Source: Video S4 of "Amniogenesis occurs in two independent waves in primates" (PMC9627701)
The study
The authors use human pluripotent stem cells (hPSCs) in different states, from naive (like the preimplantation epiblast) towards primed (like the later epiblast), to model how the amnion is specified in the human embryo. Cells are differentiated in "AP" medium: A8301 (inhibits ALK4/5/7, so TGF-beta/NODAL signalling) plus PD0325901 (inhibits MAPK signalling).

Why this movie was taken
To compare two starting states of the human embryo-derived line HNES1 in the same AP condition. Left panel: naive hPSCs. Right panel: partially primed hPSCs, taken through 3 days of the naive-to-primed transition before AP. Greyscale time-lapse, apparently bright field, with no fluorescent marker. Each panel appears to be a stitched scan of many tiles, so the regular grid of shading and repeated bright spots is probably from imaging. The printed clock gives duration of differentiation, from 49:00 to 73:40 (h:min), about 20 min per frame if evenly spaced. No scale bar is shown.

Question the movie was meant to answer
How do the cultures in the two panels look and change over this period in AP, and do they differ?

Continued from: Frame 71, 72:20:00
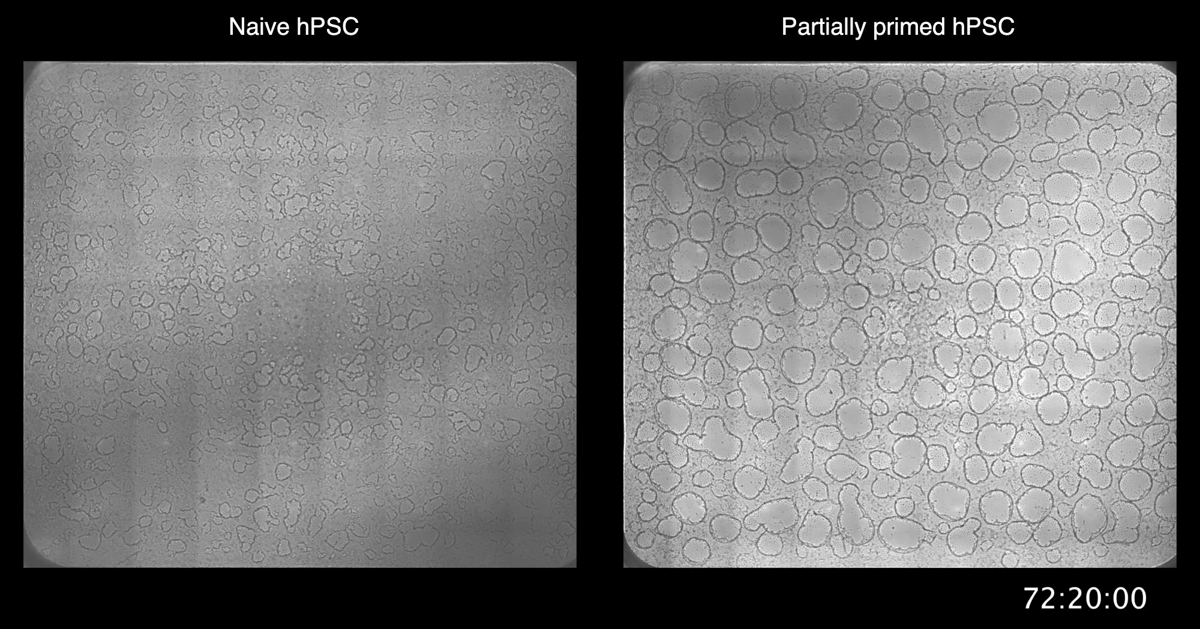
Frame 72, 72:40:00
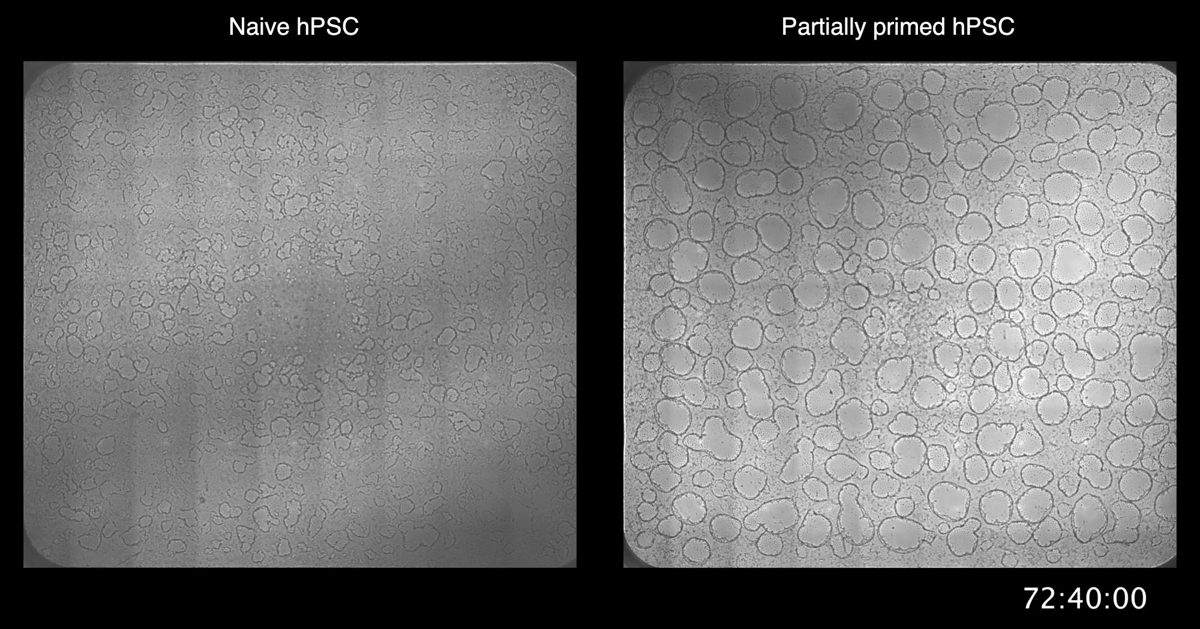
Neither culture takes an obvious step in these 20 minutes. In the partially primed sheet, touching compartments near the upper left keep their dividing borders, the waisted and notched ones keep their shapes, and none fuses, collapses or clearly widens. If these are domes, pumping still roughly balances leakage and tension, while attached cells between them hold. The darker upper left corner reflects lighting, not deflation.

Many larger primed compartments have a double border: a smooth outer contour around a ragged, beaded inner one, often with a narrow band between. A dome produces this if its inflated wall bulges beyond a scalloped line of attachment. A companion focus series from the same study shows that arrangement, with ragged patches at the dish giving way to smooth, round walls at higher focus, although I do not know that it shows these conditions. Cells heaped or curled around an open gap could also give two lines, but would not readily explain so smooth and round an outer one, so the double border now favours doming.

The naive culture keeps its small, irregular outlines, consistent with its slow growth over hours; the size difference between starting states persists without revealing either fate.

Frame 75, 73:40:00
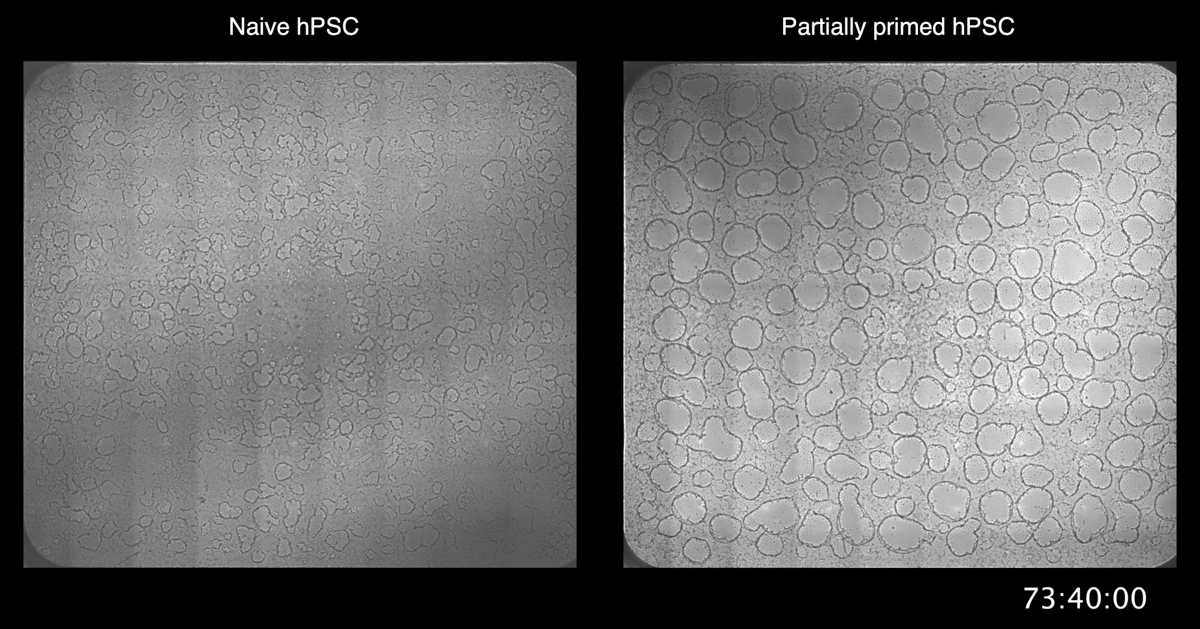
The two cultures end the movie still apart and still changing at their small compartments. The partially primed sheet holds its large, rounded compartments, with crisp rims, shared borders and notches intact and no clear fusion. Small ones among them fare differently: several near the lower left and just above the large oval lose much of their rim in this last hour. If these are domes, pumping still matches leakage in the large ones, while small ones are probably draining and settling back onto the dish.

The naive culture keeps filling slowly. Its compartments gain about 8% in area over the hour, but remain small and ragged, many bounded only by open arcs. Those arcs may be partly lifted edges of sheet, where sealing or detachment is incomplete.

A spotted patch at the very centre of the naive culture stays almost free of compartments, which crowd around it. The primed centre is also mottled and sparse, so something shared, perhaps seeding density, probably limits doming there in both.

Overall, the same AP medium gives earlier and larger remodelling from partially primed cells and a later, smaller and unfinished response from naive cells. Assigning amnion or trophectoderm would need markers.

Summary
AP medium blocks NODAL/TGF-beta and ERK signalling in both cultures, so their different responses probably reflect starting state, although each condition is shown only once. Partially primed cells already had scattered closed outlines at 49 h. By 59 h these had enlarged and rounded into many broad compartments, mostly in place, with some neighbours joining. Large compartments then widened slowly, by about 4-7% per 3-4 h, fused occasionally and were steady from 72 h; none clearly collapsed. From about 68 h, many small ones between them faded. Naive cells showed their first rings at about 54-56 h and dozens by 59 h, then formed small, ragged compartments across the culture outside a sparse centre, still widening at 73:40.

The likeliest mechanism is doming: tight junctions seal an epithelium, ion transport draws water beneath it, and the sheet lifts until pressure and leakage balance tension and adhesion. Rounding, fusion, the plateau and the smooth outer contour bulging beyond a ragged base fit this. Companion movies of the same study show a sheet lifting out of focus over several hours as its edge peels, and a stained, cell-covered hollow dome, though I do not know that they show exactly these conditions. Height cannot be resolved in this movie, so contractile gaps are not strictly excluded. Neither fate can be read from shape.

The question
The movie answers the visible comparison clearly, but the biological cause only partly. Partially primed cells remodel earlier and more extensively: outlines exist at 49 h, are large by 59 h and change little in width after 72 h. Naive cells look nearly uniform at 49 h, start at about 54-56 h, have outlines over most of the culture by 61:40 and many small, irregular ones at 72:00 and 73:40. They therefore share a delayed response but had not reached the primed size by the end. Whether they would catch up is unknown, as they were still growing. In other work, PD plus A83 took naive human cells toward trophectoderm, and this potential switches to amnion as pluripotency progresses (PMC8189439). The movie cannot show whether either culture here followed that rule.

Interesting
1. The primed compartments coarsen: from about 68 h, small outlines between the large ones lose their rims while large rims stay crisp. Small domes may leak, or drain into larger neighbours as models of connected lumens predict (PMC8445475); small gaps may also close. Confidence in the pattern is high, and low for the cause. Track individual compartments at higher magnification, with a membrane label, a tracer in the fluid and confocal height measurements.

2. Naive compartments gain in both number and size, with tracked areas rising about 1.5-fold from 68:40 to 72:00, yet they start at least five hours late and many have open borders. Late sealing, weak ion transport, leaky junctions or firm attachment could each hold them back. The pattern is clear, but the cause is a guess. Compare ZO-1 staining, tracer leakage and adhesion, inhibit Na+/K+-ATPase with ouabain, and film beyond 74 h to see whether they catch up.

3. Both cultures have a mottled centre with few large compartments. Seeding density or local crowding could impair sealing or detachment, independently of starting state. Confidence in the pattern is moderate, and low for the cause, because one field per condition could share a plating artefact. Count nuclei early, vary seeding density and repeat in several wells.

